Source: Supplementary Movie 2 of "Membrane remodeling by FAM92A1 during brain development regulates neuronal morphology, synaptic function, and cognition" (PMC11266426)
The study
The authors make mice lacking one or both copies of the Fam92a1 gene and examine their brains, neurons and cell membranes. To test endocytosis they use primary fibroblasts isolated from the ears of adult mice.

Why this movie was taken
It is one of three matching live recordings, one per genotype (wild-type, FAM92A1+/-, FAM92A1-/-). This one shows heterozygous (FAM92A1+/-) fibroblasts. The methods say cells were incubated with 4 µM FM1-43, a fluorescent dye used to follow endocytosis, for 7 min before time-lapse confocal imaging at 5% CO2 in a heated chamber. Single panel: a grey image of the cells with green overlaid; green is presumably FM1-43, though the caption does not state the colours. Stated interval 30 s for 50 min (100 frames), played at 7 frames per second. No clock or scale bar is visible in the frames seen, and the scale is not given.

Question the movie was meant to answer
Does FM1-43 signal appear in these fibroblasts over time, and if so when and where?

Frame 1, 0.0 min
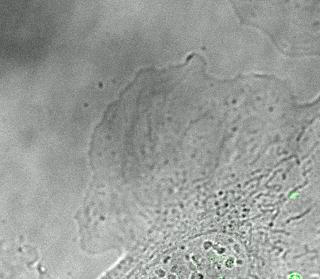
A spread ear fibroblast is being tested for how well it internalises its own surface membrane with, presumably, one working Fam92a1 copy. The cell extends a broad, thin lamella with a ruffled margin toward open substrate. Behind it, thread-like organelles, most likely mitochondria, radiate from a granule-rich zone of probable endosomes, lysosomes or lipid droplets, next to a rounded, outlined region that is probably the nucleus, its dense bodies being nucleoli.

FM1-43 inserts into the outer leaflet of the plasma membrane and fluoresces strongly only in lipid. When membrane buds inward, the dye is carried along, normally into early endosomes and then toward perinuclear compartments. BAR domain proteins such as FAM92A1 bind and curve membrane, so reduced dosage might slow that budding; this movie alone cannot show it without the matching genotypes.

After about 7 min in dye, uptake appears barely under way. FM1-43 marks one compact spot among the threads, another deeper in the cell body, and faint patches over the nuclear region, perhaps vesicles above or below it. The lamella and most granules show no signal. The two bright spots could be early endocytic compartments or dye-bound debris. The cell edge is not outlined either, so surface labelling is probably below the display threshold.

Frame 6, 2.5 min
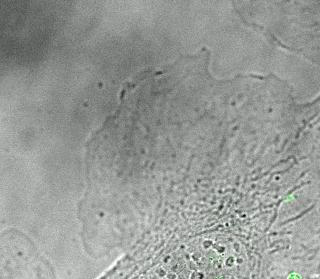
The fibroblast is remodelling its leading edge vigorously, but over these 2.5 min FM1-43 uptake has not visibly advanced. A dense ruffle rises along the outer lamella margin at about 1 min, thickens until 2 min, then breaks into short remnants as the margin beside it smooths and spreads slightly. This is probably actin-driven membrane lifting and folding back. Ruffles can enclose fluid as macropinosomes, which would carry dye inward, yet no labelled vesicle appears behind this one.

Deeper in, granules shuffle from frame to frame, and the probable mitochondria bend and reconnect into longer threads, through fusion or by moving into focus. The labelled spot beside them changes shape and ends slightly nearer the nucleus, by about a third of its own length. That shift is small and irregular, so it could be a tethered compartment jostled by its surroundings, or stuck dye, rather than an endosome on a directed run. The dense bodies in the outlined region barely move while the granules do, which supports reading them as nucleoli.

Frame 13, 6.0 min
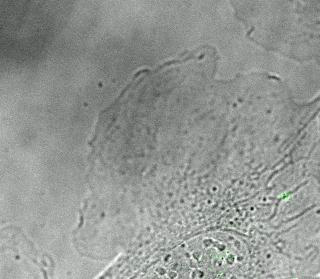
The fibroblast is pushing its lamella forward in repeated cycles of protrusion and ruffling, while bulk FM1-43 uptake still has not visibly begun. The indented front fills out into a smooth arc by 3.5 min as a dense ruffle rises along its flank. By 4 min that fold lies slightly behind a fresh thin margin, as expected if actin polymerises at the edge while poorly anchored membrane is swept rearward. It fades by 5 min; another ruffle peaks farther along the front at 5.5 min, so activity shifts between sectors. Neighbouring cells ruffle too.

No dye-filled vesicle appears behind these folds, so any macropinosomes formed are unlabelled, too dim or out of focus. The labelled spot stays beside a probable mitochondrion that bends and shortens, and steps slightly nuclear-ward near 5.5 min, so it is not rigidly fixed to the substrate. The deeper spot shrinks against the limit of the view and is gone by 5 min. The nucleoli meanwhile creep slightly toward the front, the opposite way, so that spot probably moved independently of the nucleus. Granules keep shuffling without clearly gaining dye, and the specks over the nucleus only flicker.

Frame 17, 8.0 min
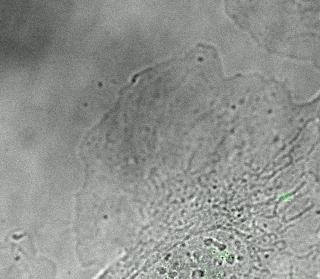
The fibroblast's front is shifting from tall ruffles to flatter spreading, and FM1-43 uptake still has not visibly advanced. The dense folds along the upper front thin out by 7 to 7.5 min, and the one on the lower flank is gone by 6.5 min. A thin margin then advances along that flank, partly filling the recess between the two lobes. This probably reflects actin assembly pushing a sheet that now stays attached to the substrate instead of lifting. The switch is local and brief: a compact new fold stands on the upper front by 8 min.

No labelled vesicles appear behind the subsiding folds. Granules regroup above the nucleus, some perhaps leaving focus, without gaining dye. The labelled spot stays over the bend of the same probable mitochondrion, drawn out along it and no brighter, so a compartment held against that thread remains plausible. The faint nuclear specks keep their place beside the nucleoli, which argues against freely moving endosomes.

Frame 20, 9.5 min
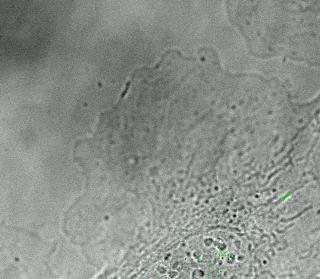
The fibroblast is breaking its front into separate lobes, while FM1-43 uptake still does not visibly advance. A fold darkens over the foremost lobe at 8.5 min and is gone by 9 min, when the margin beside it has filled out into a smooth arc. By 9.5 min that arc is scalloped and a short new fold stands on the flank. Lower down, two rounded lobes push outward, probably where actin assembly locally outpaces retraction. Both neighbours also spread thin margins toward this cell, so the motility is not peculiar to it.

Among the threads, the downward arm of the probable mitochondrion next to the labelled spot disappears by 9 min, through fission or loss of focus. The spot does not move, so it was not held by that bend, though it could still be tethered to the remaining thread or stuck to the surface. Dark granules gather near it without acquiring dye. The faint haze over the perinuclear granules does not clearly rise.

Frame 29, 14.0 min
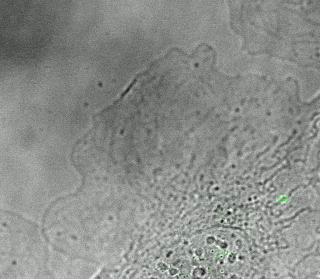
The fibroblast now concentrates its net advance in its lowermost lobe, while FM1-43 uptake still shows no clear rise. That lobe spreads outward fairly steadily as a thin, smooth sheet and almost meets the neighbour, whose own margin ruffles at 11 and 12.5 min. Actin assembly there is probably matched by good adhesion. The upper front instead ruffles in turn, with folds at its crest at 10 min, on its flank at 11 min, on the middle lobe by 13 min and on the flank again at 14 min, for little net gain. Faint curved bands behind it from about 12 min may be actin arcs or folds carried rearward.

Small granules appear within the advancing lobe, probably carried in with cytoplasm, but without dye. The labelled spot rounds up and barely shifts, while the probable mitochondrion's segment on its nuclear side fades from view. Tethering to that thread therefore looks less likely; another anchor or stuck dye remains possible. The signal over the nucleus only flickers.

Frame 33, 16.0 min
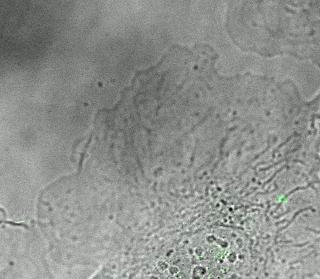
The fibroblast's upper front is losing ground while its lowermost lobe keeps spreading, and FM1-43 uptake still shows no clear rise. The flank fold vanishes by 14.5 min and the margin there then draws back into scallops, probably because its adhesions fail to hold. A crest fold lasts from 14.5 to 15.5 min. On the middle lobe, a fold dense at the edge at 15 min lies at the lobe's base by 16 min, outside which a thin rim remains, again as rearward-swept membrane would. Curved bands behind the front sharpen, favouring actin arcs or retained folds.

The lowermost lobe now touches or overlaps its neighbour at 14.5 min, and the neighbour raises a dense fold nearby from 15.5 min. This could be a contact response, but that margin ruffled before contact too.

A round, ring-edged body becomes distinct in the inner lamella at about 15 min, possibly a vacuole or macropinosome, but it carries no dye. The labelled spot stays at the thread's end, changing only shape, and shuffling perinuclear granules gain no clear dye.

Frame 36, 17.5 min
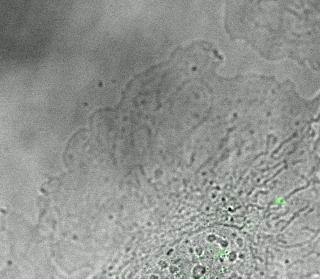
The fibroblast reverses its pattern: its upper front and middle lobe regain ground while the lowermost lobe stalls, and FM1-43 signal around the nucleus begins to lift. Along the upper flank, the scalloped margin fills out into a thin smooth rim. The middle lobe's basal fold shrinks and is gone by 17.5 min as its rim swells into a rounded arc, so actin assembly there probably outpaces retraction again. A crest fold rises at 16.5 min and shifts around the tip as the tip extends.

The lowermost lobe's margin buckles by 17.5 min, with a small dense fold at its shoulder. Contact with the neighbour could have halted it, but that neighbour's own fold had vanished by 16.5 min and every sector has cycled this way, so local loss of adhesion explains it equally well.

A probable mitochondrion along the nuclear border hooks upward at one end, while the labelled spot stays at its thread's tip. The haze among the perinuclear granules reaches about 1.4 times its level in the first few minutes, just above its earlier range, and the patch over the nucleus also strengthens. This could be the first delivery of dye into perinuclear endosomes, though so short a rise could still be fluctuation.

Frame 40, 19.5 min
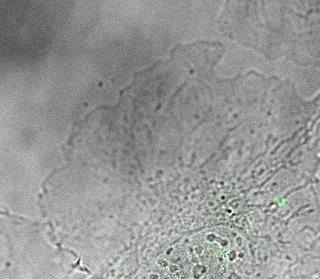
The fibroblast trades ground between sectors again while FM1-43 signal around the nucleus keeps rising. Its upper front flattens and widens, and its lowermost lobe, which had stalled, withdraws at its lower end where it meets the neighbour. The crest fold shrinks by 18 min and the tip broadens into a blunt arc. The middle lobe fills the notch that separated it from the flank, apart from a dense fold at 19 min that is gone 30 s later. Along the lowermost margin, a dense line rises at 19 min and condenses at its lower end by 19.5 min as the neighbour's edge abuts it. This fits contact-induced retraction better than before, though earlier cycles occurred without contact. The curved bands behind the front break up, favouring transient actin arcs or folds over stable structures.

A probable mitochondrial thread again reaches toward the labelled spot from the nuclear side, so its earlier fading may have been loss of focus, and tethering stays open. A refractile granule sits beside the spot without clear dye. Among the perinuclear granules, FM1-43 now stands at about 1.5 times its early level. The likeliest reading is slow delivery into endosomes or lysosomes clustered there, because the lamella and open substrate gain nothing.

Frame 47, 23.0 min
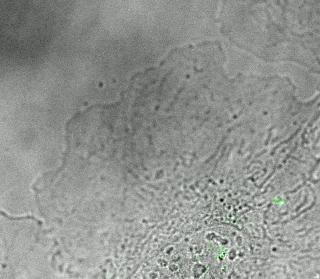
The fibroblast reverses its lowermost lobe's retreat while FM1-43 continues to build up around the nucleus, about 30 min after dye addition. The dense line at the lower end breaks up by 20.5 min, and the margin there spreads back outward as a faint edge although the neighbour remains adjacent. Lasting contact-induced retraction now looks less likely; a passing loss of adhesion fits better. The lobe's outer margin folds at 22 min, then flattens into a thin point, while the middle lobe smooths and the upper tip widens into the recess beside it.

FM1-43 among the perinuclear granules climbs to nearly twice its level in the first few minutes, strongest just outside the nuclear border. Its ups and downs between frames do not follow image sharpness, so focus jitter alone does not explain the climb.

Around the labelled spot, the refractile granule dims from 20.5 min and is gone by 22 min, having moved away or lost focus, so it was not firmly coupled to the spot. Probable mitochondria nearby gain a branch toward the nucleus and bend into a loop, yet the spot holds its place, favouring an independent anchor or stuck dye. A new dark granule beyond the nuclear border carries no visible dye.

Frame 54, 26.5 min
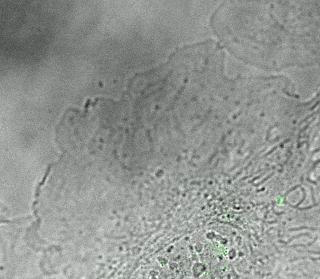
The fibroblast first spreads its middle and lowermost lobes, then ruffles along both almost together, while FM1-43 around the nucleus settles at about twice its early level. The lobes swell into smooth arcs by 25 to 25.5 min. Dense folds appear at 26 min, and by 26.5 min one runs along most of the lowermost margin while another indents the middle lobe. Earlier folds mostly took turns between sectors, so this near-synchrony could reflect a shared rise in contractility or membrane tension, or simply overlapping local cycles. The upper tip narrows to a point and meets the neighbour's widening margin, with a small dense fold at the junction at 25 min.

The labelled spot dims by about a third near 24.5 min, becomes more compact and jogs slightly away from the nucleus as the adjacent probable mitochondria rearrange into a ring-like loop. It may have lost some labelled membrane, been displaced by the loop, or shifted in focus. FM1-43 among the perinuclear granules fluctuates but keeps the gain made since about 17 min, as expected if dye is retained in endosomes or lysosomes there. The dark granule beyond the nuclear border is gone by 25 min, so it moved or lost focus.

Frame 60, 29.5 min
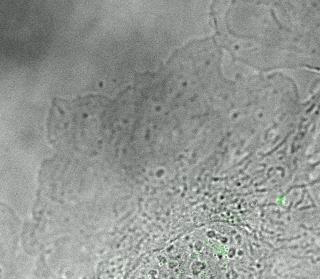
The fibroblast resolves its near-synchronous ruffling and resumes spreading, while FM1-43 around the nucleus slips back somewhat but stays well above its early level. Dense folds remain on both lobes at 27 min, but most are gone by 27.5 min and both margins are smooth by 28 min. Ruffling then returns only on the middle lobe: short folds stand at its outer shoulder at 28.5 min, and the margin there pushes out into a pointed corner by 29 min. This independent relapse favours overlapping local actin cycles over a lasting cell-wide rise in tension. The side margin next to the upper neighbour also loses its fold and swells into a rounded lobe.

A probable mitochondrion curls into a hook, and the ring-like loop beside the labelled spot opens by 29.5 min, through fission, unfolding or loss of focus. The spot flattens briefly at 28 min and then becomes compact again, still in place, which fits earlier evidence for an independent anchor or stuck dye. No labelled vesicle trails the folds. The perinuclear signal falls from a little over twice to nearly 1.8 times its early level, so delivery may have paused, dye may be leaving by recycling, or labelled granules may have left focus.

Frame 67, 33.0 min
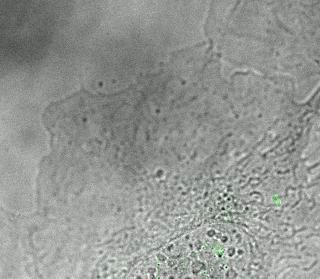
The fibroblast converts its ruffling middle lobe into smooth spread lamella, while FM1-43 around the nucleus holds at nearly twice its early level about 40 min after dye addition. A dense fold stands on that lobe's outer shoulder at 30 and 30.5 min but is gone by 31 min; the rim then fills toward the flank, leaving a nearly continuous edge by 33 min. Actin assembly there probably again outpaces retraction. A dense stretch on the lowermost margin at 30 min also clears. The neighbour raises a sharp fold at 30.5 min, and this lobe's lower end then draws back slightly, by contact or its usual cycling. The upper tip flattens into a tapered edge. On the cell's other side, what looks like a cell-free gap opens beside the probable mitochondria by 31.5 min, so the margin there is probably withdrawing.

The probable mitochondrion ending at the labelled spot bends away from about 31 min, while the spot drifts slightly nuclear-ward. This weakens tethering to that thread; the drift is too small to indicate directed endosome transport. The ring-edged body in the inner lamella has become dark and sharply outlined but still holds no visible dye, so it is not a labelled macropinosome.

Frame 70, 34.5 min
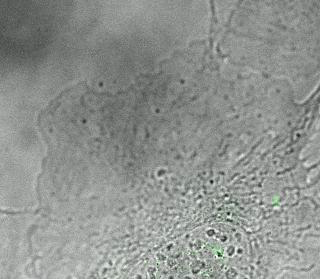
The fibroblast extends its upper front and middle lobe quietly while ruffling moves to its neighbours, and FM1-43 around the nucleus steps up to about 2.3 times its early level. The foremost tip swells into a broader arc and the notch below it becomes shallower, with no dense fold on that rim, so actin assembly there probably still outpaces retraction. Where this cell meets the upper neighbour, its straight, tapered edge becomes scalloped. The neighbour raises a tall fold along its free margin at 33.5 min, which lengthens by 34 min and thins by 34.5 min, while a ridge just inside the junction disappears by 34 min. The lower neighbour raises a dense line against this cell by 34.5 min, but no clear retreat follows yet.

Perinuclear granules disperse from a tight cluster as the dye signal in their zone, mainly along the nuclear border, strengthens. That could be further delivery into endosomes or lysosomes, or granules spreading into the imaged plane. The nearby hooked probable mitochondrion straightens or loses focus without dye. The labelled spot narrows slightly but holds its place as threads beside it rearrange, again fitting an independent anchor or stuck dye.

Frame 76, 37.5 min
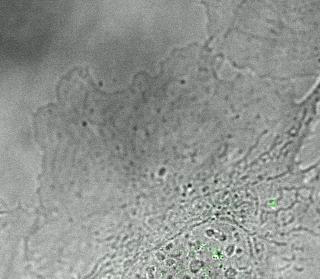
The fibroblast again splits its front into lobes by uneven protrusion, while FM1-43 around the nucleus keeps its gain about 44 min after dye addition. The broad foremost arc stays fairly smooth until 36 min. The tip then pushes up into a rounded lobe, and a notch deepens between it and the middle lobe. A second small bulge grows in the recess beside the tip from about 36 min. Local bursts of actin assembly probably drive both. Faint bands parallel to the margin sharpen within the middle lobe, consistent with transient actin arcs or retained folds. The upper neighbour's tall fold subsides, and the ridge inside the junction returns by 37.5 min. On the cell's other side, the gap has widened, leaving a narrow process of cytoplasm between it and the open substrate beyond.

Probable mitochondria align into a long thread above the labelled spot, and another again passes its base at 36 min. The spot creeps slightly nuclear-ward, too slowly to suggest motor-driven transport; inward flow or withdrawal of the cytoplasm around it could carry an anchored compartment or stuck dye equally well. One perinuclear granule region brightens briefly at 35 min, but the zone as a whole stays near 2.4 times its early signal.

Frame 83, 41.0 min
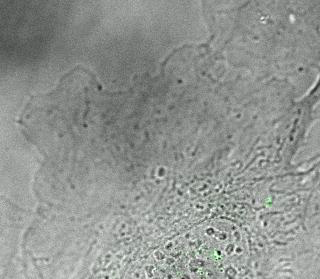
The fibroblast merges its foremost lobes into one broader front and then draws part of that front to a point, while FM1-43 around the nucleus stays at about 2.5 times its early level 48 min after dye addition. The notch between the tip and middle lobe fills by about 39 min, after a brief fold on the tip at 38.5 min. A dense line on the middle lobe's lower flank at 39 min is followed by an indentation there, and by 41 min the margin above has become a dense-tipped corner. Protrusion beside a retracting sector, perhaps pinned by an adhesion, could produce this. The edge near the upper neighbour rounds out as the ridge at their junction disappears.

Probable mitochondria beside the labelled spot change from a branched, looped network to roughly parallel threads. The spot continues its slow nuclear-ward creep despite this, again suggesting carriage by flow of the surrounding cytoplasm. Dark granules line up within the narrow process beyond the threads, perhaps along microtubules, without dye. Label therefore remains confined to the spot, the perinuclear granule zone and the patch over the nucleus.

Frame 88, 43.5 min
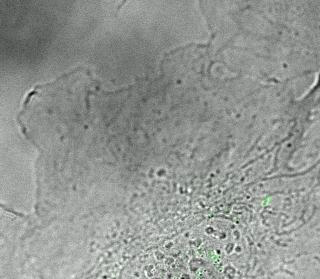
The fibroblast straightens its lower flank while its foremost corner keeps folding, and FM1-43 around the nucleus dips slightly but stays more than twice its early level about 50 min after dye addition. The dense-tipped corner flattens by 41.5 min, folds again at 42 to 42.5 min, smooths by 43 min, then raises a longer fold on its outer shoulder. The indentation below fills to a nearly straight edge, so actin assembly there probably overtakes retraction. The lower neighbour raises a dense fold at the junction at 43 min, which thins into a line by 43.5 min.

Within the narrow process, the row of granules gives way to a branched thread by 42.5 to 43.5 min, leaving one granule; some of that row may therefore have been a beaded mitochondrion. Shorter threads below the labelled spot form a loop, yet the spot barely moves. FM1-43 specks sharpen along the upper nuclear border from 42.5 min even as the wider haze among the granules eases. Dye may be concentrating in fewer endosomes or lysosomes there, or those granules may simply have come into focus.

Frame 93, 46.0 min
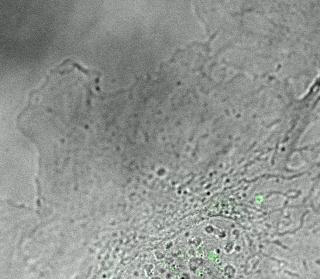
FM1-43 signal around the nucleus rises again, adding to the gain made since about 17 min. From 44 min the haze among the perinuclear granules is plain along the upper nuclear border, and at 46 min, about 53 min after dye addition, the granule zone shows some 2.7 times its early signal. This fits slow delivery into endosomes or lysosomes clustered there, although a small focus change could contribute to the latest step. No labelled vesicles arrive from the lamella.

The labelled spot holds still until 45 min, then rounds up and steps slightly nuclear-ward by 46 min. That pause-and-move pattern fits steady flow of the surrounding cytoplasm less well than I suggested; a brief pull on an anchored compartment is possible, though stuck dye remains open.

In the narrow process, one arm of the branched probable mitochondrion meets the long thread at 45 to 45.5 min and is separate by 46 min, through transient contact, brief fusion or overlap. At the front, the corner fold vanishes by 44.5 min and ruffling shifts to the foremost crest.

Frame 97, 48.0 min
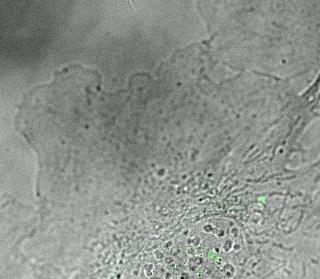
The FM1-43 haze around the nucleus holds its highest level so far but does not build further in this interval. It is most evident among the perinuclear granules at 46.5 to 47 min and slightly weaker by 48 min, about 55 min after dye addition. The granule zone still shows about 2.7 times its early signal, so labelling of clustered endosomes or lysosomes remains the likeliest reading. No labelled vesicles arrive from the lamella, so the route is unseen.

The labelled spot elongates at 46.5 min beside a small dark body, then rounds up and ends slightly farther from the nucleus. Its recent nuclear-ward step therefore did not begin sustained inward transport; it is more likely jostled in place. The adjacent probable mitochondrion changes from a thread with a looped end to a nearly straight one without carrying the spot along.

At the front, the crest fold fragments, shifts to the shoulder by 47 min and clears as the rim rounds. A new smooth lobe bulges from the neighbouring recess by 48 min, probably another local burst of actin assembly.

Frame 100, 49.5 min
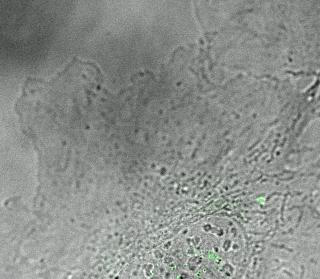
FM1-43 haze around the nucleus ends the recording at its strongest, nearly three times its early level in the granule zone. It is clearest among the granules and threads along the upper nuclear border at 49 to 49.5 min, about 56 min after dye addition. Having built in steps since about 17 min, it is the best candidate for gradual labelling of perinuclear endosomes or lysosomes. The image also sharpens slowly, so focus may add to the rise. No labelled vesicles arrive from the lamella, so the route stays unseen, and any effect of Fam92a1 dosage needs the other genotypes.

The labelled spot lengthens at 48.5 min and is compact again by 49.5 min without travelling, while the probable mitochondrion beside it hooks downward. An anchored compartment or stuck dye remains likeliest.

At the front, a dense fold on the outer flank lasts only around 48.5 min. The foremost crest then draws up into a point, and the smooth recess lobe becomes scalloped, so local actin-driven protrusion and ruffling continue despite the sparse dye signal.

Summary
FM1-43 inserts into the plasma membrane and enters cells on inward-budding vesicles; BAR proteins help curve such membrane. This heterozygous fibroblast stayed highly motile while dye built up slowly and only around its nucleus. From 0 to 16 min its front alternated between ruffling and flat spreading. Its lowermost lobe reached a neighbour at 14.5 min, retreated around 19.5 min and recovered by 23 min. Both lobes ruffled almost together at 26.5 min; by 49.5 min the lamella reached well beyond its starting margin. On the cell's other side an apparent gap opened from about 31.5 min, leaving a narrow process. Probable mitochondria looped, bent and straightened throughout. One labelled spot, present from the start, moved little in any one interval but ended clearly closer to the nucleus, so dye stuck to the substrate is unlikely. Signal among perinuclear granules was flat until about 15 min, doubled by about 25 min and nearly tripled by the end. No labelled vesicles were seen travelling inward from the ruffles.

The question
Yes, weakly. FM1-43 is already present at 0 min, about 7 min after dye addition, as two compact spots and faint specks over the nuclear region, so its first appearance was missed. One spot leaves view by 5 min. From about 17 min signal rises among the granules outside the upper nuclear border, with a pause near 30 min and further steps at 33.5 and 44 min. The patch over the nucleus also strengthens from about 16 min. The lamella and open substrate stay at baseline throughout. The image sharpens slowly, so focus may add to the rise, but frame-to-frame dye changes do not follow sharpness; the faint overlay is coarsely compressed, so the fold changes are approximate. In the matching movies, the wild-type field gains label widely, including bright spots and vesicle-like dots, whereas the knockout field stays almost unlabelled. This cell falls between them. That order fits a dosage effect, but one field per genotype, with unknown display gain and some label off the cells in the wild-type field, cannot establish it.

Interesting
First, the labelled spot's distance to the nucleoli shrinks by about 40% over 50 min despite changing mitochondrial neighbours; the nucleus's own advance explains only about a fifth of that. Surrounding threads drift the same way, apparently more slowly. It could be an endocytic compartment, or surface-bound dye, carried by inward flow or by withdrawal of that side of the cell. The movement is clear, its cause uncertain. Surface-dye quenching or washout, Rab5/LAMP1 markers and nocodazole would separate these.

Second, the nucleus advances toward the front between 0 and 49.5 min while a speck on open substrate stays fixed until the lamella reaches it, so stage drift is unlikely. Nuclear movement may be coupled to lamellar spreading, with moderate confidence. The overlying dye patch shifts relative to the probable nucleoli, suggesting vesicles above or below the nucleus. Nuclear and membrane markers in z-stacks, with myosin II inhibition, would test both.

Third, repeated ruffling yields no visible dye-filled macropinosomes, and a round, ring-edged body that becomes distinct in the inner lamella from about 15 min stays unlabelled. Ruffles may rarely close, or their labelling may be too weak to see; confidence is low. Fluorescent dextran with FM1-43, compared across genotypes, would test closure and dosage dependence.

